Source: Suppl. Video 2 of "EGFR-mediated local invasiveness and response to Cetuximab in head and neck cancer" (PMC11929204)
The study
The authors embed spheroids of human head and neck cancer cell lines in type I collagen, in serum-free medium, and test how EGF and inhibitors of EGFR signalling affect cell behaviour.

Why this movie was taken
To see how cells at different depths of a spheroid respond to treatment. The dual core spheroid is made from FaDu (hypopharyngeal carcinoma) cells: an inner core expressing the fluorescent protein Dendra2 (green), surrounded by later-added, non-fluorescent wild-type FaDu cells. Treatment is high-dose EGF (9 nM). Left panel: green fluorescence; middle: phase contrast; right: overlay. The printed clock runs from 00:00 to 48:00 h, 145 frames, about 20 min apart. No scale bar; the paper gives spheroid diameter as roughly 1 mm.

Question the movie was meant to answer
What do the green core cells and the unlabelled outer cells each do over time, and does position in the spheroid matter?

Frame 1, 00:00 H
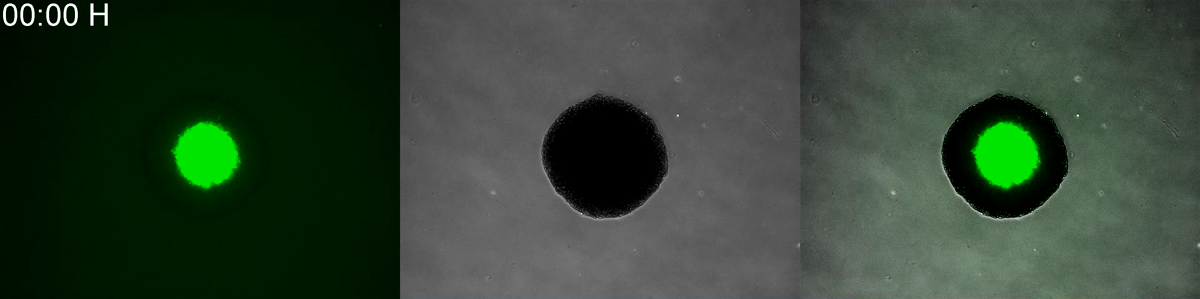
FaDu carcinoma cells here form one cohesive epithelial mass whose two layers differ in position: an inner core expressing Dendra2, and a later-added wild-type shell that alone touches the surrounding type I collagen. Cadherin junctions normally hold such spheroids together, while integrins let the rim cells grip collagen. In other work, 9 nM EGF makes FaDu cells lose contacts and turn spindle-shaped without proliferating, and Cetuximab or MEK inhibition blocks this [PMC6177200]. The treatment here is uncertain. In a companion movie this spheroid is the third panel, after one that never invades and one that disperses widely, which fits control, EGF alone, and EGF plus Cetuximab; so EGFR signalling may be held down here. EGF, antibody, oxygen and nutrients must all enter from outside, so the core may be both less treated and more starved. The experiment asks whether cells leave from the rim only, or whether core cells also move, mix or die.

At the start the layers remain separate: Dendra2 cells fill a compact core about half the spheroid's diameter, leaving a shell about a quarter of the diameter thick. The outer cells keep a continuous boundary, with no strands or detached cells in the collagen, so invasion has not begun. The mass looks opaque at this exposure and the core signal is saturated, so neither shows whether deep cells are healthy.

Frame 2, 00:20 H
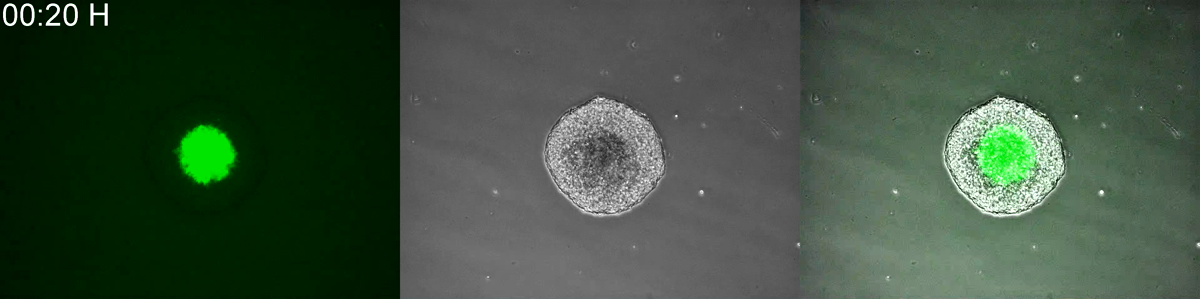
The wild-type rim cells have not begun to invade: the shell remains sealed, with a continuous edge and no strands or single cells in the collagen. Dendra2 cells also stay in one central core, so the layers have not mixed. In other epithelial cells, EGFR is phosphorylated and ERK activated within minutes, but junction remodelling and collective movement usually take hours, so rim signalling may already be under way without a change in form.

The spheroid's outline is about 4% narrower. The cells could be compacting through actomyosin tension, but the abrupt change in exposure or focus could also shift the edge, and a companion spheroid that never invades narrows by about 3% over the same interval, so this is not a sign of invasion. The saturated core's apparent shrinkage is even less reliable. Transmitted light now shows a granular, cell-packed shell and a darker centre, so the opacity at 00:00 was an exposure effect; the dark centre is consistent with a thicker or denser core, but not evidence of necrosis.

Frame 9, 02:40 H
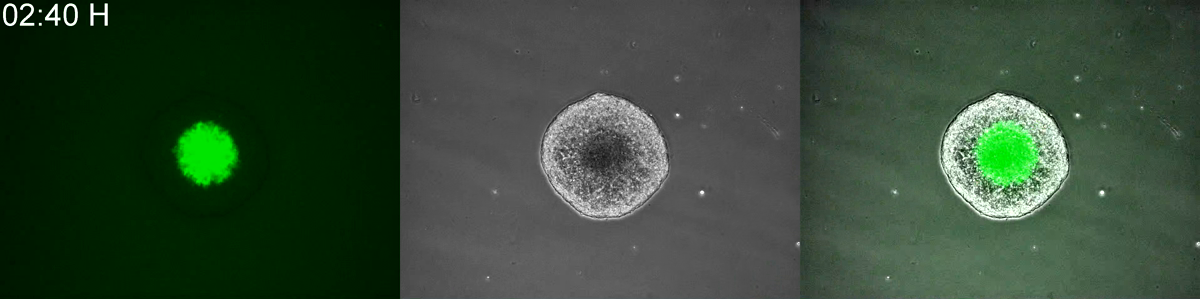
The wild-type shell still holds together as one sheet, but the spheroid relaxes outward by about 7% in diameter, mostly in the first hour or so, and its edge becomes smoother. The Dendra2 core widens about as much in proportion and stays central, so the whole mass seems to expand rather than rim cells leaving. If equal in all directions, that would be about 20% more volume in just over two hours, too fast for division alone. The companion spheroid that never invades widens by about 9% over the same time, and the widely dispersing one also swells, so this is probably a shared settling response to embedding, medium or warming, through spreading or swelling, and not an EGF effect. Early focus change could contribute to both outlines too.

The expansion more than reverses the narrowing at 00:20, so sustained compaction now looks unlikely. The darker centre may reflect thickness or focus and does not show core death. No strands or single cells enter the collagen, so any early EGFR signalling has not yet produced visible invasion or layer mixing.

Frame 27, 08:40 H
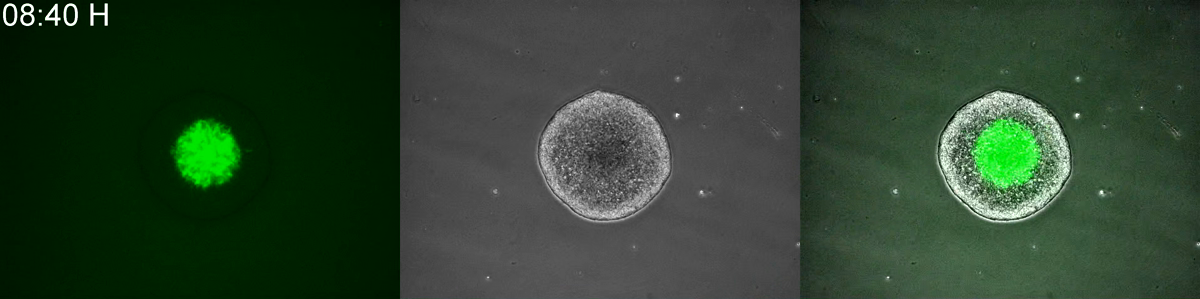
A Dendra2 cell begins to leave the core: from about 06:40 a faint projection appears at the core margin, and by 08:40 it is a thin, radial, bright process reaching into the wild-type shell. One labelled cell is probably extending and crawling outward between its neighbours, before any shell cell has entered the collagen. The rest of the core stays central and compact, so this is an individual move and not general mixing.

The wild-type shell still behaves as one cohesive sheet, widening by only another 4% while its edge stays continuous and its slight corners round off. The Dendra2 core broadens by a similar proportion, more slowly than in the first hours.

In transmitted light the dark centre lightens slightly while the inner shell around it darkens, so the spheroid becomes more even instead of simply thinning or loosening; rearranged packing, rounding up of the mass or focus drift could each do this. The core's Dendra2 signal also becomes less saturated and more mottled, through bleaching, focus or dilution. Some division could contribute to the widening, and none of these changes reports core death.

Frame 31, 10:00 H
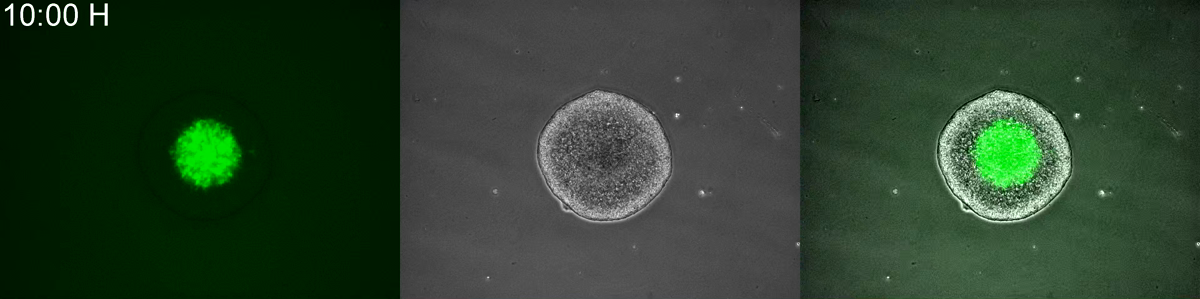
The wild-type rim makes its first local break in outline: between 09:00 and 09:20 a small bump appears on one side of the shell, projects a little further by 09:40, and at 10:00 remains attached as a smoother, rounded bud. The bud reaches only about one cell width into the collagen, so it is probably one or a few cells. It carries no visible Dendra2 signal, which fits a shell origin.

A cell could put out a protrusion of this size within 20 to 40 minutes by crawling or blebbing, so the speed does not decide between causes. Cells may be starting to invade, perhaps where EGFR signalling has loosened junctions, or may have been squeezed out at a weak point while the mass widened. An extruded dying cell is also possible; continued extension would favour invasion. In the companion movie, the spheroid that disperses widely makes its first exit at about the same time, around 10:20.

The rest of the rim stays sealed. The core's outline barely changes, but the Dendra2 cell that left its margin remains in the inner shell, so the shell is changing from both sides.

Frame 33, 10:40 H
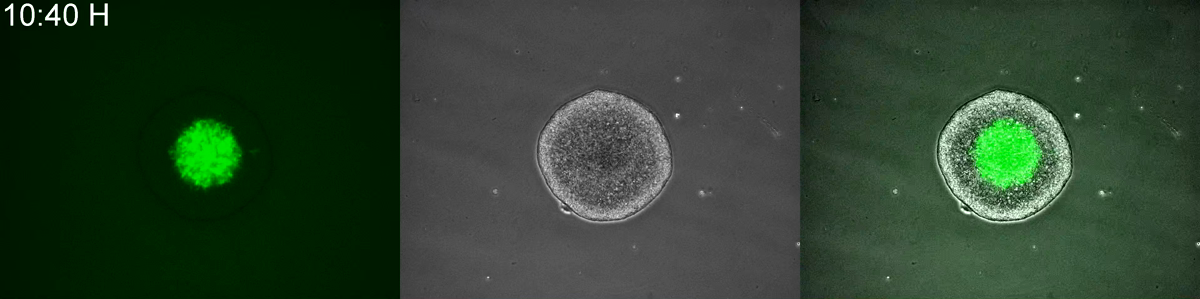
The rim bud changes shape without clearly advancing: it is rounded at 10:00, lobed and irregular at 10:20, and lies as a smoother, flatter cap against the shell at 10:40. The dark edge of the shell now appears to run on beneath it, so the bud probably sits outside a rim that is still sealed. Reshaping within 20 minutes, with no net gain in reach, fits blebbing or rounding of loosely attached or extruded cells better than a strand gripping and pulling on collagen. This weakens the early-invasion reading, although a pause before extension is still possible, and nothing here shows whether these cells are dying.

Elsewhere, the wild-type shell and the main Dendra2 core keep their size and arrangement. The faint Dendra2 cell that left the core margin is the exception: it branches at its front at 10:00–10:40 and its centre shifts slightly outward through the inner shell. Branching and slow outward movement fit a living cell probing for a path between shell cells, so an inner cell is moving at the same time as the rim opens.

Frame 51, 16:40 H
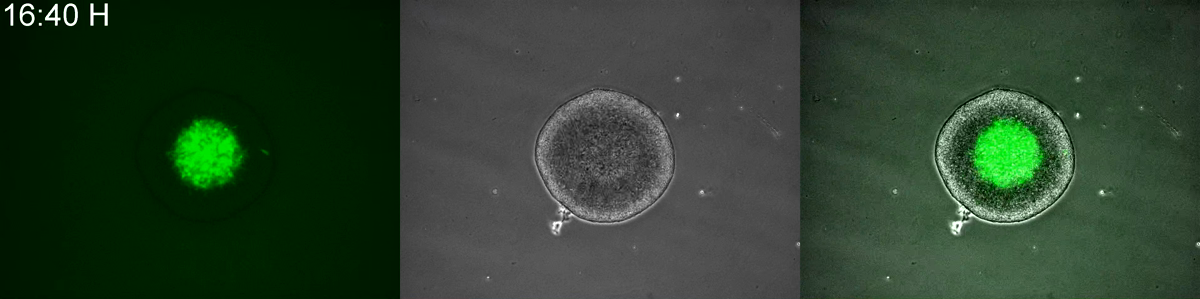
A few wild-type rim cells are now entering the collagen: the bud lengthens from about 11:40 into an irregular chain, still attached at 16:40 and lacking visible Dendra2. It reaches about a fifth of the spheroid's diameter, only two or three cell bodies long. At that cell size the spheroid is probably nearer 0.3–0.5 mm across than 1 mm, and the front gains roughly 10–15 µm per hour. This sustained outward progress fits cells crawling on collagen and revives the invasion reading I had weakened at 10:40. The chain keeps changing shape, probably as cells extend, contract and exchange grips, with EGFR–ERK signalling a plausible stimulus. Extrusion may still have opened the exit, and nearly all of the rim remains sealed.

The Dendra2 cell that left the core margin crosses much of the shell and brightens near the rim, while the core margin barely changes. Since 06:40 it has covered about a seventh of the spheroid's diameter, roughly 5–8 µm per hour, alternating short and elongated shapes. Its course can be followed back to the core, so inner cells are not wholly passive. The inner shell darkens, which could reflect thickness or focus, not necessarily cell death.

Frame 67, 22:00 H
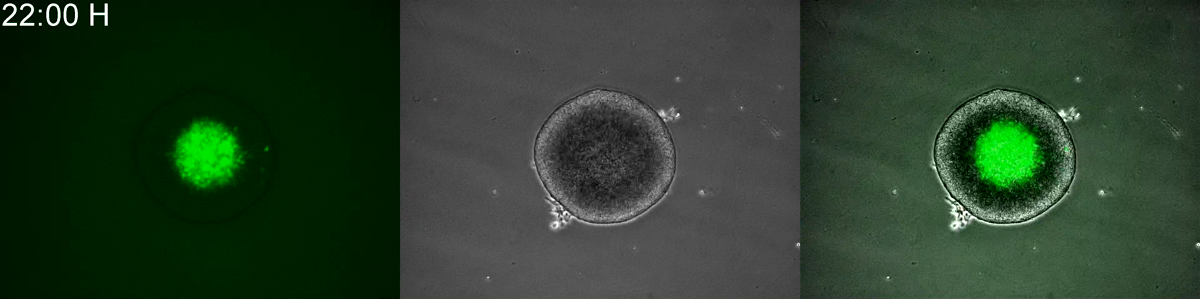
Wild-type rim cells are now invading from more than one place, so the first exit was not a lone accident. On the opposite side of the shell a second group pokes out at about 17:00, almost withdraws by 17:40, then re-emerges from about 18:00 and fans out; by 21:00–22:00 its thin, branching processes reach a bright particle already in the collagen. Retraction and return fit cells probing the matrix before gaining a hold. A tiny bump on a third side is too new to judge.

At the first site, the leading body rounds up on a thin tether by 17:40, stays round for over an hour, and at 19:20 is replaced by a larger, two-lobed mass joined to the group. Division fits that timing, since many human cells stay round for about an hour in mitosis, but two daughters are not resolved, and lost grip with pull along the tether could also have drawn it back. The group then broadens and puts out spiky processes without clear net advance.

The bright Dendra2 cell has stalled just inside the rim, and two fainter Dendra2 spots now lie in the shell beside it. The core keeps its width with a frayed edge, so a few labelled cells are probably on the move, but clear invasion still belongs to the outer cells. The inner shell darkens further, perhaps through denser packing or deep stress, but death is not shown.

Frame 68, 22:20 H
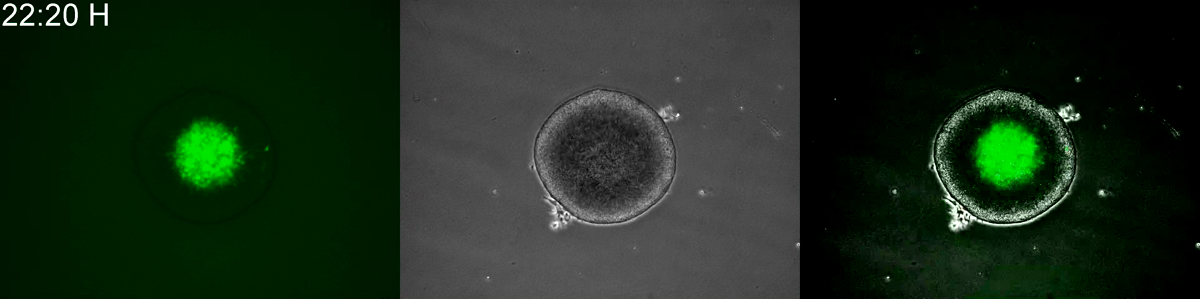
The spheroid makes no clear advance in these 20 minutes: both groups of wild-type rim cells stay attached at their exit sites and reach about as far into the collagen as before, with only small changes in shape. Cells that crawl by extending, gripping and contracting often pause like this, so one quiet interval does not show that invasion has stopped. The tiny bump on the third side is still there but has not grown into a strand, and the rest of the shell stays sealed.

The Dendra2 core keeps its width, and the Dendra2 spot stays just inside the rim, so labelled cells have still not visibly entered the collagen. The much darker surroundings and middle shell in the overlay come from a change in display contrast, because the phase view is nearly unchanged; they are not evidence of sudden cell death or loss of the shell.

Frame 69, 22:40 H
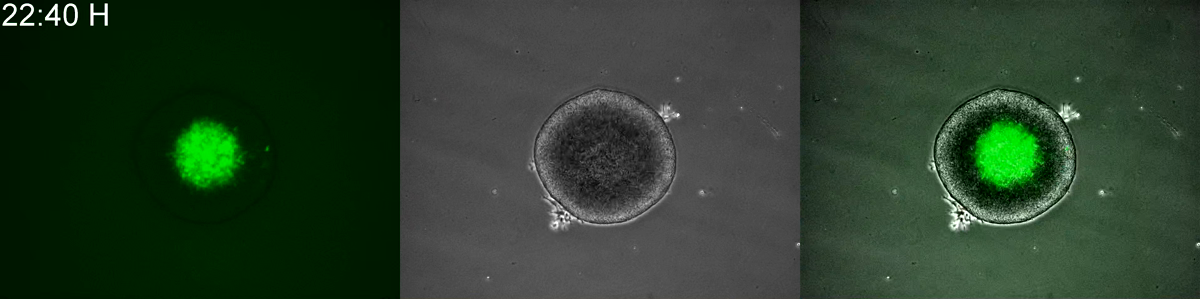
The spheroid holds its arrangement for another 20 minutes. Both groups of wild-type rim cells stay anchored at their exit sites and shift their short processes slightly without reaching further into the collagen. Those small changes suggest that the cells are still extending and retracting, but a net advance of a few micrometres would be hard to see here, so this does not distinguish a pause from slow crawling. The small bump on the third side has not become a strand, and the rest of the shell keeps its continuous edge, so invasion remains confined to a few sites even though the whole rim faces the same collagen.

The Dendra2 core keeps its width, and the Dendra2 spot remains just inside the rim, so no labelled cells visibly cross into the collagen. The middle shell and surroundings brighten again only in the overlay, which supports a display change at 22:20 rather than cell loss.

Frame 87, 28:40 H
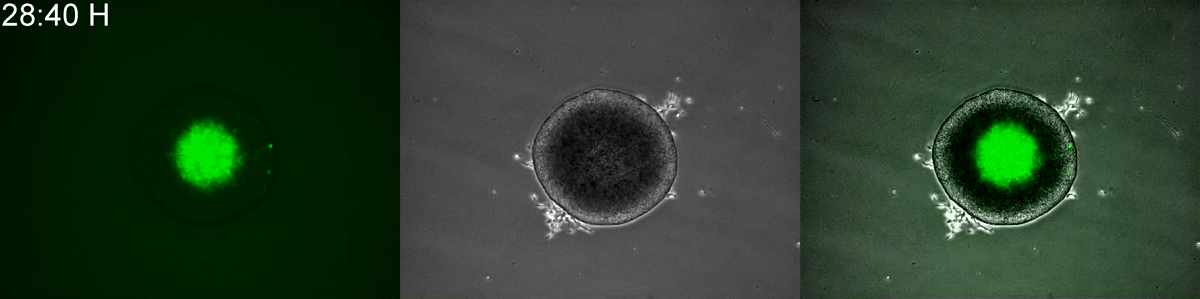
Invasion by the wild-type shell is accelerating and spreading around the rim, so the lull at 22:20–22:40 was a pause. The broader group fans out along the shell and into the collagen, branching into many thin processes. The opposite group lengthens into a forked strand, with a rounded body just beyond its tip at 28:40 that could be a detached or rounding cell. At the small third bump, a cell advances on a thin stalk from about 24:40; at 28:20 it is still tethered, and at 28:40 a rounded body lies free while the stalk stays at the rim. This is the clearest separation of a cell so far. Several new buds emerge from about 24:40, mostly on the side near the forked strand. EGFR signalling, even if only partial, could sustain protrusion and weaken junctions, while leading cells may open or pull collagen for followers. Locally weak rim or collagen could decide where exits form.

The Dendra2 core keeps its width. A second Dendra2 spot, faint at 22:00, brightens steadily just inside the rim from about 24:40, and other faint ones appear in the outer shell. They are probably further labelled cells moving outward or coming into focus. None clearly enters the collagen. The inner shell darkens with a sharper boundary, consistent with depth-dependent stress or packing, but not proof of death.

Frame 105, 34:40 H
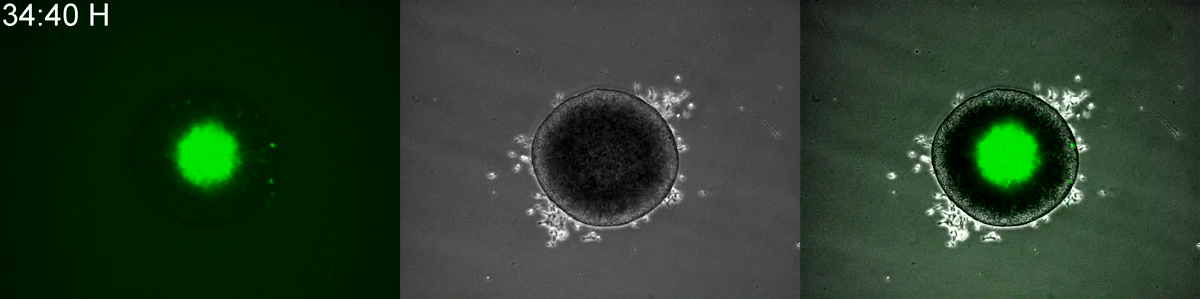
Wild-type rim cells now invade from much of the rim and part from one another at several sites. By 30:00, rounded bodies lie clear of the groups at several sites, and a small cluster that was part of the first, broad group's fringe stands apart from the shell by 34:40. EGFR signalling is a plausible cause of weakened contacts and continued motility, although thin links out of focus could remain. The opposite group spreads along the shell through neighbouring exits, and new buds fill in the rim beside it, so outward-facing cells seem broadly able to leave. Individual cells rearrange hourly, while the overall front advances more slowly.

Dendra2 cells are now scattered through the outer shell: besides the two bright ones at the rim, at least half a dozen faint ones lie near it on two sides. From 30:00–32:40, faint Dendra2 signal also straddles the rim inside a small invading group, and at 34:40 some of it lies outside the shell, so labelled cells are probably beginning to reach the collagen through an exit that cells without visible label share. The main core keeps its width and becomes brighter, so it has not emptied. Darkening spreads outward through the inner shell without the spheroid shrinking; deep stress or denser packing is possible, and death remains unproven.

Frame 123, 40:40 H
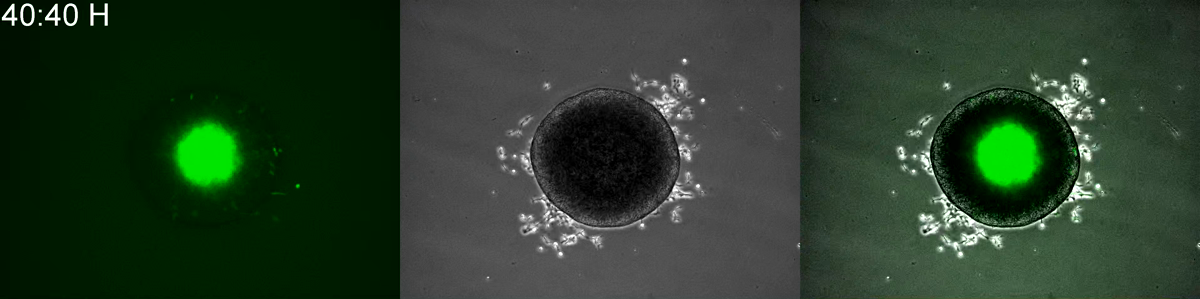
Dendra2 cells now clearly crawl into the collagen. The lower of the bright cells lodged at the rim slips outward from about 35:40, stretches radially at 40:00 and rounds up by 40:20; at 40:40 it lies about a sixth of the spheroid's diameter beyond the shell. It can be followed throughout, covering that distance in about four hours, roughly 15–25 µm per hour for a spheroid of 0.3–0.5 mm, so this is migration and not a cell coming into focus. A second, elongated Dendra2 cell bridges the rim behind it, and a fainter third, outside since about 35:40, advances slowly to one side. The upper bright cell stays at the rim. Reaching the collagen, more than original layer, therefore seems to permit escape, with EGFR signalling and exits opened by wild-type cells as plausible helpers. At least one shell-crossing labelled cell was seen to start at the core margin, although the escapees' own origins were not followed.

Wild-type cells keep spreading outward and apart: groups loosen into elongated and single cells, and one cell leaves the upper rim by 36:40. The main Dendra2 core keeps its width, so few labelled cells leave. Shell darkening reaches nearer the rim, but still does not prove death.

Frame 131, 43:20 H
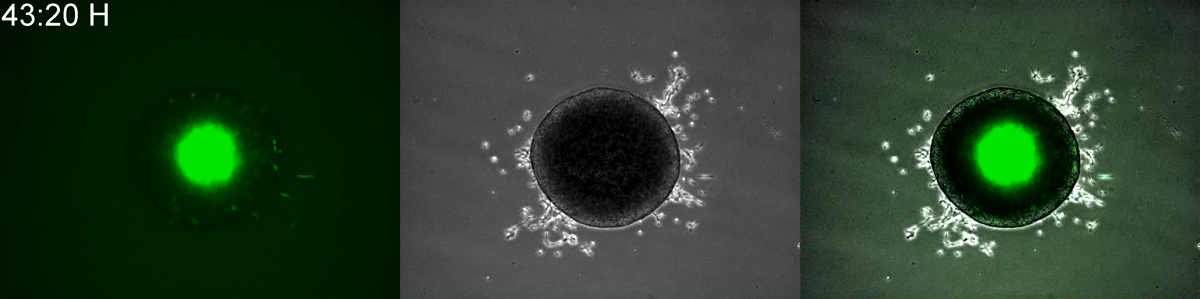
The Dendra2 cell outside the shell now shows that it can grip and crawl. It stays rounded through 42:20 with little outward drift, then by 43:00 stretches into a radial spindle with its tip further into the collagen. This argues against a dead, expelled cell. Mitosis could explain the two hours of rounding, but I cannot resolve two daughters. The spindle is about an eighth of the spheroid's diameter long and very thin, as expected for one stretched cell of about 40–60 µm if the spheroid is 0.3–0.5 mm across.

The second Dendra2 cell, in the invading group, remains elongated and now lies mostly outside the shell, the fainter third lies further out, and others dot the lower and upper rim, so labelled cells are appearing at several sites. The saturated core keeps its width, although that would hide a small loss.

Wild-type cells keep separating: the upper group draws out into a branching chain, while a lower cell rounds and then spreads thin processes. EGFR signalling may sustain these cycles of adhesion and release.

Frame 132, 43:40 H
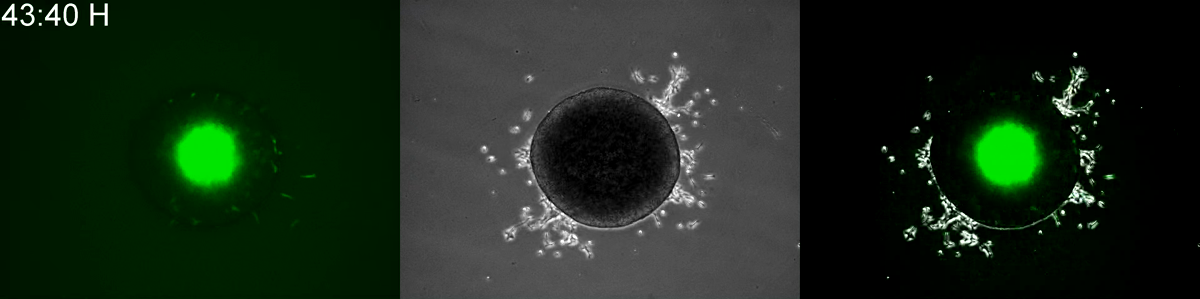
The spheroid keeps its arrangement over these 20 minutes, while invading cells adjust their contacts rather than push the front outward. In the lower wild-type group, a U-shaped strand that joined a neighbouring cluster breaks and shows a gap, leaving a shorter, bent cell on one side. The long, thin link to the outermost body persists, so release is local and does not spread through the group. At the rim above, a spread cell rounds into a small, compact body, which fits loss of grip or the start of division. Further out, two adjoining bodies now look like one elongated body, so contacts may also be forming. Such quick exchange fits weak, short-lived junctions, perhaps through EGFR signalling.

The Dendra2 spindle outside the shell stays elongated and shifts slightly outward, with its rear seeming to follow, which modestly supports crawling over stretching in place. The main core keeps its width. The shell's apparent loss is only a display change, because the phase view still shows it intact.

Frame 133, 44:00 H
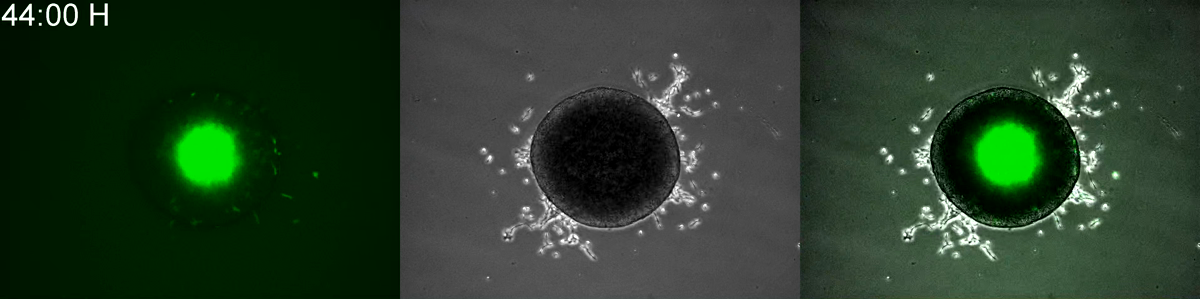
The invading cells keep making and releasing contacts without a clear advance of the overall front. In the lower wild-type group, the thin strand to the outermost body remains but bends sharply, and its inner end looks thinner where it meets the group, as if tension on it were changing. The neighbouring cluster still stands apart from the cell it had joined. Nearby, a cell stretches into a Y-shaped form that reaches where a small rounded body lay, so the two have probably touched, or that body has spread. Another cell at the group's outer edge lengthens into a straight process pointing away from the shell. EGFR signalling may keep junctions weak enough for such quick exchanges.

The Dendra2 spindle outside the shell shortens into a compact bright body near its former outer tip. This fits rear retraction, and strengthens the crawling reading, although rounding before division or loss of grip is possible. The other two Dendra2 cells outside the shell hold their positions. The core keeps its width.

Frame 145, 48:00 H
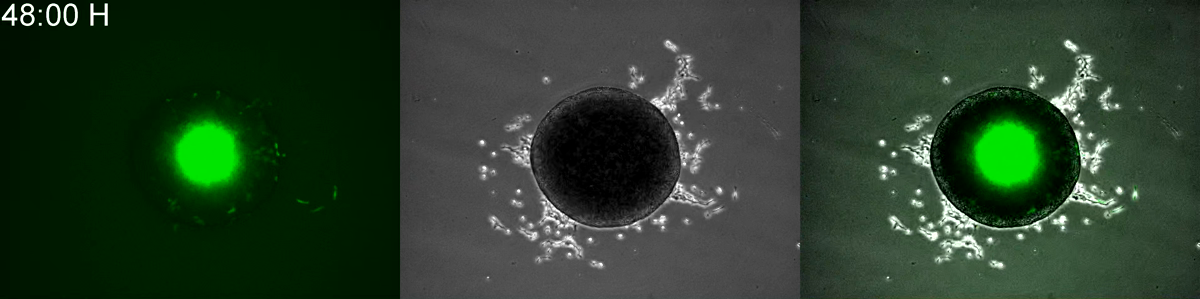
Dendra2 cells can migrate well into the collagen, though few do so by the end of the movie. The leading one repeats its cycle: it stretches at 44:40, rounds at 45:00–45:20, stretches from 46:00, shortens again at 47:40 and is elongated at 48:00. It gains about 15% of the spheroid's diameter radially in four hours, roughly 14–23 µm per hour if the spheroid is 0.3–0.5 mm across. Repeated stretching and rounding without visible daughters weakens the division reading and fits cycles of grip and release. Two other labelled cells follow: the one from the lower strand advances outward, and the fainter one also ends well outside the shell.

Wild-type cells keep dispersing: the upper chain lengthens while its leading cell joins and parts from it, another strand extends, and the lower group breaks further into rounded and spread cells.

Position therefore matters mainly as access to collagen: the shell supplies most invaders, while the main Dendra2 core keeps its edge in place and grows brighter. A companion spheroid with EGF probably alone releases far more cells, including many Dendra2 cells, which suggests that inner cells can leave in numbers when stimulation is stronger, and that Cetuximab may restrain them here. That treatment order is inferred, and death in the dark shell remains unproven.

